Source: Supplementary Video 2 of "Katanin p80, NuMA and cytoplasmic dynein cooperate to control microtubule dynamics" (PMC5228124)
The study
The authors examine p80 (KATNB1), the non-catalytic subunit of the microtubule-severing enzyme katanin, which is mutated in human microlissencephaly. They test its relation to the motor cytoplasmic dynein and to the protein NuMA, using purified proteins, cultured cells, mouse embryonic brain and patient-derived cells.

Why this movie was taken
It is one of a set of cell-free gliding assays comparing dynein alone, dynein with normal p80, and dynein with patient-mutant p80. This one has normal p80. Purified porcine brain dynein is adsorbed on the glass of a flow chamber; Taxol-stabilised, TMR-labelled microtubules (white) lie above it in 1 mM ATP at 37 °C. Recombinant p80 (0.4 µM) is added after gliding has been confirmed; it is not stated whether the movie includes the moment of addition. Only microtubules are labelled; dynein and p80 are not visible. Single panel, inverted fluorescence microscope, 100x objective, EMCCD camera. Scale bar 10 µm. Frame interval not stated; no clock printed.

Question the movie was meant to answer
How do microtubules on a dynein-coated surface behave when p80 is present?

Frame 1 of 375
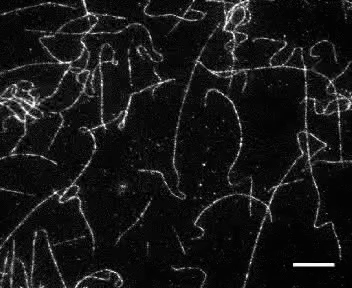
The system is a motor and its track, stripped of the cell. Cytoplasmic dynein fixed to the glass uses ATP to step toward microtubule minus ends; because the motor cannot move, the filament does, normally gliding with its plus end leading. Many dyneins share each microtubule, so its motion reports their combined pull and grip. Taxol prevents the filaments from depolymerising, and without katanin's catalytic p60 subunit, p80 should not sever them. The test is therefore whether p80 changes how dynein drives or holds microtubules: faster, slower, stalled, or released.

At this moment the microtubules are held close to the surface, in focus along much of their length, many of them tens of micrometres long. They are strongly deformed, with hairpins, sharp kinks, small end loops and two or three dense tangles. Taxol microtubules are stiff and thermal motion alone would hardly bend them this tightly, so these shapes probably record motors pushing filaments against points where they are pinned, by inactive dynein or by opposing motors. Flow during loading or sticking to the glass could contribute. One frame cannot show whether gliding is under way, which way filaments are heading, or whether p80 is already present.

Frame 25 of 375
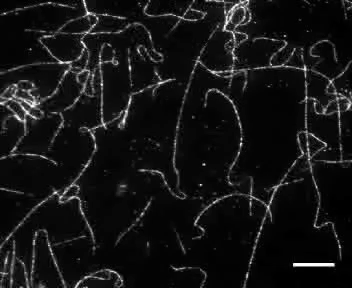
The microtubules are not gliding; they are held in place. Across these frames their ends, crossings and hairpins keep the same positions, and I see no filament advance, detach or break. They also hardly waver: almost no free end swings, and tight bends do not spring open as stiff Taxol microtubules should if let go. The clearest exception is a short end jutting from a kinked filament toward the small S-shaped loop, which trembles by about 0.1 µm, so its last 2 µm or so is probably not gripped. Most filaments are therefore probably held at many points along their length, with the bending already present at the start locked in. If motors made those bends, they did so before this stretch.

With ATP present, a dynein lawn normally keeps filaments moving, so this fits p80 already being present and leaving dynein bound but not moving the track. p80 could act on dynein or tether microtubules to the surface. Inactive motors or ATP loss would look similar, and only the dynein-alone chamber can separate these. Because the frame interval is unknown, very slow gliding cannot be excluded yet.

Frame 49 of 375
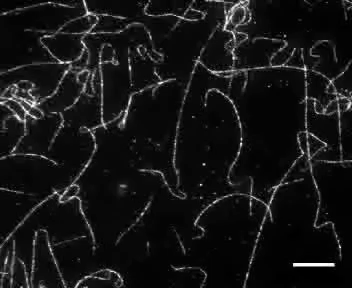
The microtubules stay arrested: over this interval none visibly glides, lets go or breaks, and the slight softening of some segments in the last frame comes with no shift in position. Short, isolated filaments are as still as those in the tangles, so entanglement cannot be what stops them; the hold must come from the surface or from something bridging the filament to it.

The hold is also persistent. A dynein that simply cycled weakly would be expected to let short filaments diffuse or drift off, yet they stay in focus with their bent ends intact. That favours a strongly bound, non-stepping state, or p80 acting as a tether, over loss of dynein's grip, though this movie cannot tell the two apart. Ends and crossings have now kept their places to within a fraction of a micrometre since the start, which makes slow gliding less likely, but without a frame interval I cannot put a limit on speed.

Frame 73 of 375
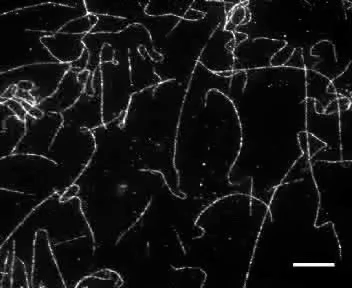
The microtubules remain arrested, with no gliding, release or breakage that I can see. Uneven labelling along the lattice adds a useful check: on the long, straight filament beside the small end loop, the brightest speckle stays at the same place along its length. The microtubule is therefore not creeping along its own path, a motion that an unchanged outline could hide in the middle of a long filament.

The short trembling end near the S-shaped loop is an exception. It leans sideways by about 0.2 µm while its base stays put, so the filament is not gliding but its last 2 µm or so is free to pivot. Filament lengths hold, as expected for Taxol-stabilised polymer and p80 without its catalytic partner, and the tight loops stay closed, so the grip elsewhere still resists elastic recoil. This continues to fit dynein held on the track without productive stepping, or p80 tethering the track, but filaments stuck directly to the glass would look just as still, so the cause of the arrest remains open.

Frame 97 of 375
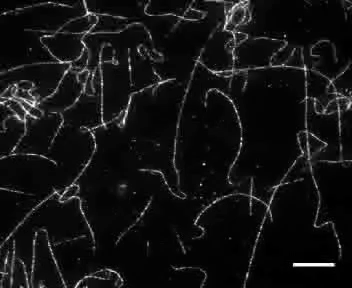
The microtubules stay arrested: none visibly glides, detaches or breaks, and nearly all free ends, crossings and the tangle's loops keep their places. Only the short end near the S-shaped loop still trembles about its fixed base. Dynein with 1 mM ATP is therefore still producing no net filament transport. Any pull the motors generate is too weak, too balanced or too firmly resisted to shift even short, isolated filaments.

Some segments soften in the current frame, most clearly the upper part of the long, gently curved filament, but their paths do not change. A similar softening came at frame 49, so this is probably video compression refreshing the picture rather than microtubules lifting off the glass. The same compression can hide small thermal fluctuations, so my earlier inference of grip at many points, drawn from the lack of wavering, should be held more loosely. The lack of gliding and the persistent tight bends still support firm holding, without showing whether p80, inactive dynein or the glass provides it.

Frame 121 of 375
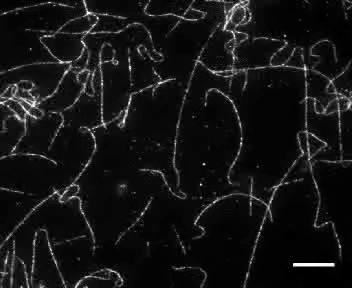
The microtubules are still arrested, and this interval makes that conclusion firmer. The picture refreshes sharply at the current frame, so filament positions are no longer simply carried over by compression. The long curved filaments, the small end loops and the isolated short filaments all reappear on the same paths, so the lack of net transport is real.

A few faint tips and loops, such as the hairpin beside the upper straight filament, become clearer all at once with that refresh. This is recovered detail rather than gliding or growth, as the rest of each filament keeps its place.

Bends in the isolated filaments have also not relaxed, so whatever holds them still resists their elastic recoil. Dynein locked on the track, p80 tethering it, or sticking to the glass would all do this. Nothing here separates them, and wavering too small to survive compression cannot be excluded.

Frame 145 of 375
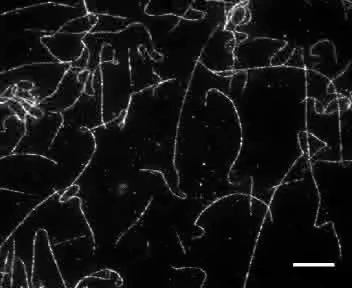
The microtubules remain arrested. When the picture refreshes at the current frame, the long curved filaments, the isolated short ones and the tight bends are still on the paths they held at frame 121. Dynein has therefore produced no net filament transport across the interval.

One local movement is real. The short end that trembled earlier now leans about 0.25 µm further toward the same side, roughly 0.6 µm in all from its earlier position, while its base stays put. Thermal bending of a stiff microtubule firmly clamped about 2 µm from its tip should be much smaller than this, so the end is probably pivoting on a loose or damaged base, or being pulled by a motor that still works.

A few faint ends look shorter, including the upper tip of the short isolated filament near the hooked arc, and some tangle loops soften. These changes appear together in one step, so they are probably lost image detail rather than depolymerisation, severing or gliding. The wider hold still does not distinguish locked dynein from p80 tethering or adhesion to glass.

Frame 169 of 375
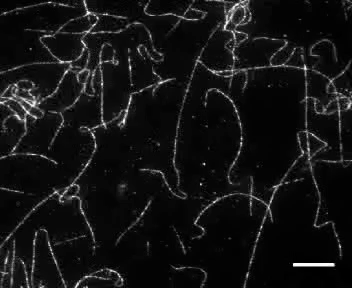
The microtubules remain arrested, but a small object is moving along one of them. A bright speck on the long, gently curved filament, just below its crossing near the upper tangle, faded at frame 97; a speck now emerges about 0.7 µm further from that tangle. The filament's other marks have not shifted, so the whole microtubule has not glided. If it is the same speck, a small labelled tubulin fragment or aggregate is probably being carried along a stationary track, or a short overlapping filament is sliding over it.

The short isolated filament near the hooked arc has its full upper tip again, and the loops in the dense tangle reappear as distinct strands. Taxol-stabilised polymer should not regrow abruptly without supplied tubulin, so the apparent shortening at frame 145 was lost image detail. The long curved filaments, free ends and tight bends lie where they were, so dynein has produced no net filament transport.

The arrest still fits dynein held without productive stepping, p80 tethering, or adhesion to the glass, but the speck hints that some movement along the lattice remains possible.

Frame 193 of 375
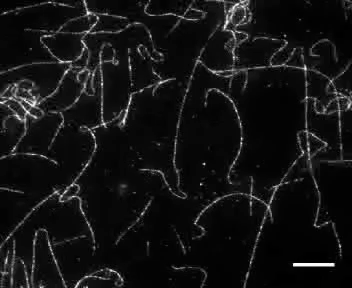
The microtubules are still arrested, now about halfway through the movie. Long curved filaments, short isolated ones and tight bends lie on the same paths as at frame 169, so dynein has again produced no net filament transport and nothing has visibly escaped the surface. The speck on the long curved filament does move: it travels about 0.4 µm further from the upper tangle while the filament's other marks stay fixed. It shows one-way movement along a held track, whether a motor carries it or a short overlapping filament slides.

The other changes come in one step at the current frame: the tangle's loops blur, the hooked end beside the right-hand vertical filament disappears, and a faint filament tip at the left edge shortens. Dynein-driven motion should carry a filament along its path, and severing should leave fragments or gaps; neither is seen. A simultaneous, blocky loss like this is most likely compression, as at frame 145.

The hold on whole filaments is therefore sustained, but its source, whether locked dynein, p80 tethering or the glass, is no clearer.

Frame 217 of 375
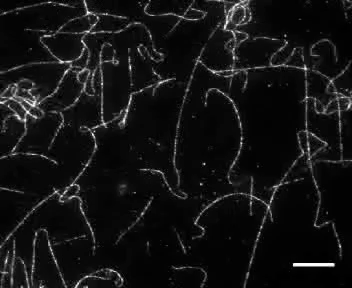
The microtubules remain arrested: long curved filaments, isolated short ones and tight bends keep their paths, with no glide, release or break visible. The speck on the long curved filament creeps on in the same direction, by about 0.2 µm, past marks that stay still. The short horizontal filament beside the long right-hand vertical one, cut by a blocky edge at frame 193, is whole again a few frames later on the same line, which supports lost image detail rather than severing.

One possibility I raised at frame 97, motors pulling in balance, now looks unlikely for isolated filaments. A microtubule is polar and dynein normally walks toward its minus end, so motors sharing one filament should add their forces rather than oppose each other. Arrest of nearly straight, separate filaments therefore points to motors that are not stepping productively, or to a resisting load: a p80 tether, inactive dynein bound to the track, or direct sticking to glass. If a motor moves the speck, at least some stepping survives in the chamber, which would count against complete ATP loss.

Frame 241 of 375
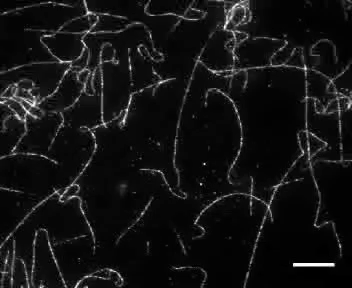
The microtubules remain arrested, with no gliding, release or severing visible. Long arcs, isolated short filaments and free ends keep their paths through this interval, so dynein still produces no net filament transport. The speck on the long curved filament advances about 0.2 µm further from the upper tangle. Its progress has kept one direction since it reappeared, so motor-driven movement is more likely than random diffusion. At the current frame the left tangle and neighbouring loops blur in one step, and the top of the long curved filament fades. The surrounding strands keep their course, so this is most likely lost image detail.

I should qualify one earlier argument: tight bends that stay closed need not all be resisting elastic recoil, because sharp bending can damage a microtubule lattice and leave it permanently curved. The stronger evidence for a hold is that whole filaments, including short, nearly straight ones, neither drift nor leave the surface. Dynein bound without productive stepping, a p80 tether and adhesion to glass all remain possible.

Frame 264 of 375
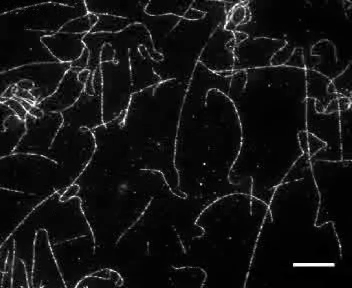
The microtubules remain arrested, with dynein producing no net filament transport and no filament visibly released or cut. The loops in the left tangle that blurred at frame 241 are distinct strands again within a few frames, in the same arrangement, which supports lost image detail. The speck on the long curved filament moves about 0.2 µm further along it while the filament itself stays put.

Arrest by a dynein-binding protein has a precedent: LIS1, also mutated in lissencephaly, slows gliding on yeast dynein by more than half and keeps the motor attached to the microtubule even while it turns over ATP (PMC3438448). p80 could act in a similar way, holding the motor on its track without productive stepping, and that would fit filaments that neither glide nor drift off. This is only an analogy, because neither protein is visible here, and p80 tethering or adhesion to the glass would still look the same. The creeping speck suggests that, if p80 does this, not every motor need be held.

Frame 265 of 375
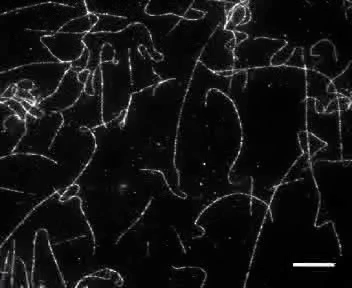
The microtubules are still arrested. Only one frame separates these views, and the long arcs, isolated short filaments and crossings keep their paths, so dynein has moved nothing detectably. On its own, so short a step is a weak test of gliding, but it does continue the long arrest already seen.

The small differences come with a picture refresh. The left tangle's upper loop breaks up in a blocky patch, and the curled lower end of the hooked filament near the centre loses its faint tip, while the rest of each filament stays in place. A motor would carry the whole filament along its path, and severing would leave a clean gap or a separated piece, so these are most likely lost image detail. Dynein held without productive stepping, p80 tethering and adhesion to the glass all remain possible.

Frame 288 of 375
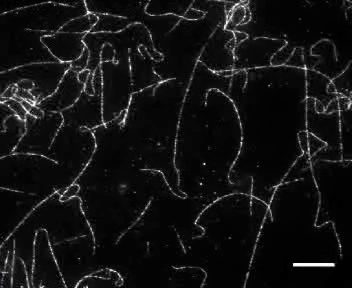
The microtubules remain arrested, with dynein producing no net filament transport. The long arcs, the isolated short filaments and the free end of the curved filament below the left tangle keep their paths throughout, while the speck on the long curved filament creeps about 0.2 µm further along. The tangle's upper loop, blocky at frame 265, is traceable again in its old arrangement, supporting lost image detail over severing. A faint tip at the left edge drops out by the current frame, as it did at frame 193, while the rest of that filament stays put, so depolymerisation is unlikely.

Photodamage deserves a mention, because excited TMR can generate oxygen radicals that break microtubules and inactivate motors. Filaments remain intact and the picture has dimmed only by about a tenth since early in the movie, and the arrest was already present in the opening frames, so light exposure during this recording probably did not cause it. Earlier exposure cannot be excluded, and dynein locked on its track, p80 tethering and sticking to glass remain unresolved.

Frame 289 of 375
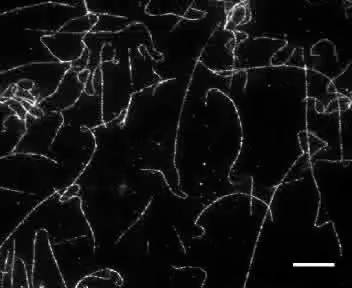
The microtubules are still arrested; one frame on, the long arcs, isolated short filaments and crossings keep their paths, so dynein has moved nothing detectable. The picture refreshes here, and the faint tip at the left edge that was missing at frame 288 is back on its old line. Stabilised polymer should not regrow abruptly without supplied tubulin, so that loss was image detail rather than depolymerisation.

The same refresh opens an apparent gap in the arch of the hairpin beside the upper straight filament. Sharp bends are where a strained microtubule would be most likely to break, so this deserves checking. However, the two arms have not sprung apart or shifted, and other faint segments soften in the same step, so lost detail is more likely than breakage; if the arch reappears, breakage is ruled out. The source of the hold remains unresolved.

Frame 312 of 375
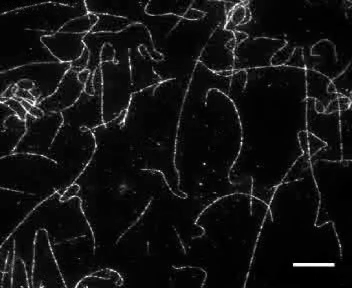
The microtubules are still arrested, and the check set at frame 289 comes out against breakage. The arch of the hairpin beside the upper straight filament is continuous again well before the current frame, joining the same two arms on the same path, so the gap was lost image detail. I had also leaned on the arms not springing apart, but that was weak evidence: a filament gripped along its length could break and still keep its shape. The intact arch is the better argument, and it fits p80 having no severing activity without p60.

The long arcs and isolated short filaments keep their places, and the left tangle's strands become clearer without rearranging. Only the speck on the long curved filament advances, by about 0.3 µm, past marks that stay fixed. Dynein therefore still produces no net filament transport, and even strongly bent filaments neither visibly unbend nor break. Whether non-stepping dynein, p80 tethering or the glass holds them remains unresolved.

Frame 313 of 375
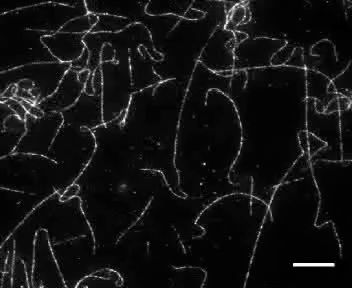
The microtubules are still arrested. Only one frame has passed, so this is a weak test of gliding, but the long arcs, isolated short filaments and crossings all keep their paths, and dynein has moved nothing detectably.

A faint gap shows again on the far side of the hairpin's arch, as at frame 289, again at a picture refresh and with both arms in place. A break that opened, sealed and reopened at the same point is implausible, since severed ends rejoin only slowly and by chance. This therefore supports the earlier reading of lost image detail in a dim stretch of an intact microtubule.

The same refresh thins the upper loop of the left tangle, while the curled filament below it becomes easier to follow on its old line, so neither loss nor growth of polymer is indicated. The cause of the hold, whether non-stepping dynein, p80 tethering or the glass, remains open.

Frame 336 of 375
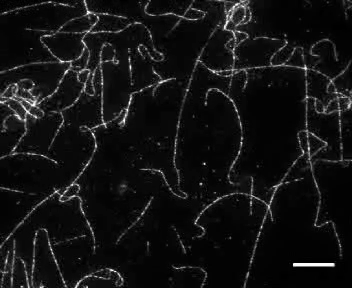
The microtubules remain arrested, and dynein moves none of them detectably along its path. Long arcs, free ends and isolated short filaments keep their places. The hairpin's arch is traceable again between the same two arms, and the left tangle's loops sharpen without rearranging, so the filaments are still intact. Even the speck on the long curved filament barely advances in this interval.

The arrest is nearly uniform: short and long, straight and bent filaments are all still across the field, the exceptions so far being that speck and the one short end that leaned over earlier. Scattered dead motors or sticky patches of glass would probably leave some whole filaments gliding, so a cause acting throughout the chamber is more likely. I gave too little weight to the protocol, in which p80 goes in only after gliding is confirmed. If this recording follows that addition, dynein and ATP were working beforehand, which makes glass adhesion or motors inactive from the outset less likely. p80 holding dynein on its track or tethering microtubules then becomes the better guess, though later ATP loss would also stop filaments.

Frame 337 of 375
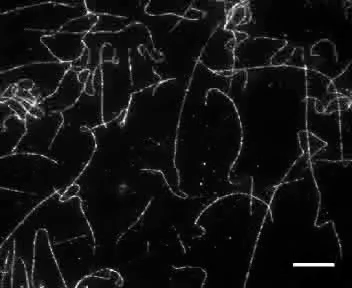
The microtubules are still arrested. One frame on, the long arcs, isolated short filaments, free ends and crossings keep their paths, so dynein has moved nothing detectably, though so short a step is a weak test of gliding.

The hairpin's arch loses its far side again at this refresh, for the third time, and the left tangle's strands blur together. Both arms of the hairpin stay in place, and its small end loop remains as a blocky remnant, so this is lost image detail rather than severing.

I would add one caution to my frame 336 argument: even if gliding was confirmed first, adding p80 also adds its buffer, and a change in salt or a diluted ATP supply could slow motors throughout the chamber. p80 holding dynein on its track or tethering microtubules remains my better guess. A matched buffer addition, or the mutant p80 chamber if its buffer is the same, would be the useful comparison.

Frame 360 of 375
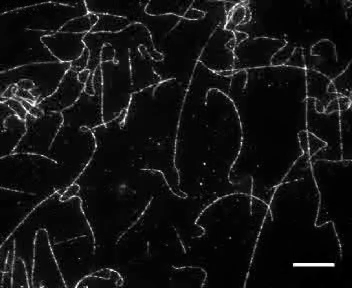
The microtubules remain arrested, and dynein has produced no detectable filament transport as the movie nears its end. The long arcs, isolated short filaments, free ends and crossings keep their paths. The hairpin's far side and small end loop are distinct again within a few frames, and the left tangle resolves into the same strands, so the filaments are still intact. The speck on the long curved filament creeps on by about 0.3 µm.

At frame 49 I said no speed limit was possible, but a relative one is. In the companion dynein-alone movie, filaments glide roughly 0.1 µm per frame. Here the labelling marks on representative filaments have moved no more than about 0.1 µm along them in more than 300 frames, once a slow drift of the whole field, about 0.3 µm, is allowed for. If both movies use the same frame interval, gliding is at least a hundredfold slower and effectively stopped; the speck, at about 0.01 µm per frame, is about tenfold slower than normal gliding. That strengthens the case for arrest, but not for its cause: p80 holding dynein or tethering microtubules is still my better guess.

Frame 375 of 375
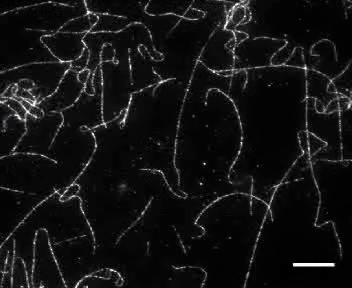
The microtubules stay arrested to the last frame: long arcs, isolated short filaments and nearly all free ends finish on the paths they have held throughout, with no visible gliding, release or severing. The curled filament below the left tangle breaks up briefly and then reappears on its old line, so it is lost image detail rather than a cut. The speck on the long curved filament ends about 2.4 µm from where it began, a slow movement along a track that itself never moved.

Overall, dynein supplied with ATP carries no microtubule detectably, yet the filaments stay at the surface. The companion movies help with the cause: filaments glide on dynein alone and with p80 G33W, but not with p80 S535L. If the chambers share a buffer, buffer or added protein in general is not what stops gliding, so normal p80 is. My best guess remains that p80 makes dynein hold its track without productive stepping, or tethers the track itself. In a cell, such holding could help dynein and NuMA anchor microtubule minus ends at spindle poles, but that is speculation here.

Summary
Dynein fixed to the glass should use ATP to step toward microtubule minus ends and so push each filament along, plus end leading. The chamber also contains p80, although neither protein is visible and the time of its addition is unknown. In this movie the microtubules are arrested from the first frames to frame 375. Long arcs, short isolated filaments, hairpins and tangles keep their paths, and none visibly glides, leaves the surface or is cut. Two small movements stand out. One short end pivots sideways by about 0.6 µm, mostly between frames 49 and 145. A bright speck creeps about 2.4 µm along a long, stationary filament, still until frame 96 and moving clearly after about frame 160. Apparent gaps and shortened tips (frames 145, 193, 289 and 313) later reappeared in place, so they were lost image detail. Intact filaments fit Taxol stabilisation and the absence of katanin's catalytic p60. Dynein bound but not stepping productively, or p80 tethering the track, could hold the filaments. No clock is printed, so times can be given only as frame numbers.

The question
With p80 reported present, microtubules on dynein stay at the surface and do not detectably glide. Frames 1, 121, 241, 312 and 375 show this best: labelling marks on representative filaments move no more than about 0.1 µm along them. In the companion dynein-alone movie filaments glide roughly 0.1 µm per frame, so with equal frame intervals gliding here is at least a hundredfold slower. The movie answers the behavioural question clearly. The causal answer comes from the companions: filaments also glide with p80 G33W and with p80 lacking its first 56 residues, but stay in place with p80 S535L. Unless buffers differ, this makes p80 itself the cause, and suggests its N-terminal region is needed. It does not separate p80 locking dynein from p80 tethering microtubules.

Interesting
First, a speck creeps one way along a filament that does not move, at about 0.01 µm per frame, roughly a tenth of normal gliding. It may be a labelled tubulin fragment carried by a motor that still steps, or a short overlapping filament sliding (confident of the movement, unsure of the cause). Labelled dynein and polarity-marked microtubules would show whether it goes toward the minus end with a motor.

Second, short, nearly straight filaments stop as completely as long, tangled ones. This suggests a chamber-wide hold that needs few attachments, rather than entanglement (fairly confident of the pattern, unsure of the cause). Varying dynein density and p80 dose, including p80 on dynein-free glass, would separate motor locking from tethering; labelled p80 would show where it binds.

Third, sharply kinked microtubules stay intact. In other work katanin binds strongly at damaged lattice (reviewed in PMC10095862), so p80 alone may not cut even strained sites (moderate confidence; p80 binding there is unseen). Adding p60 and ATP while imaging kinks would test whether they are preferred cutting sites.

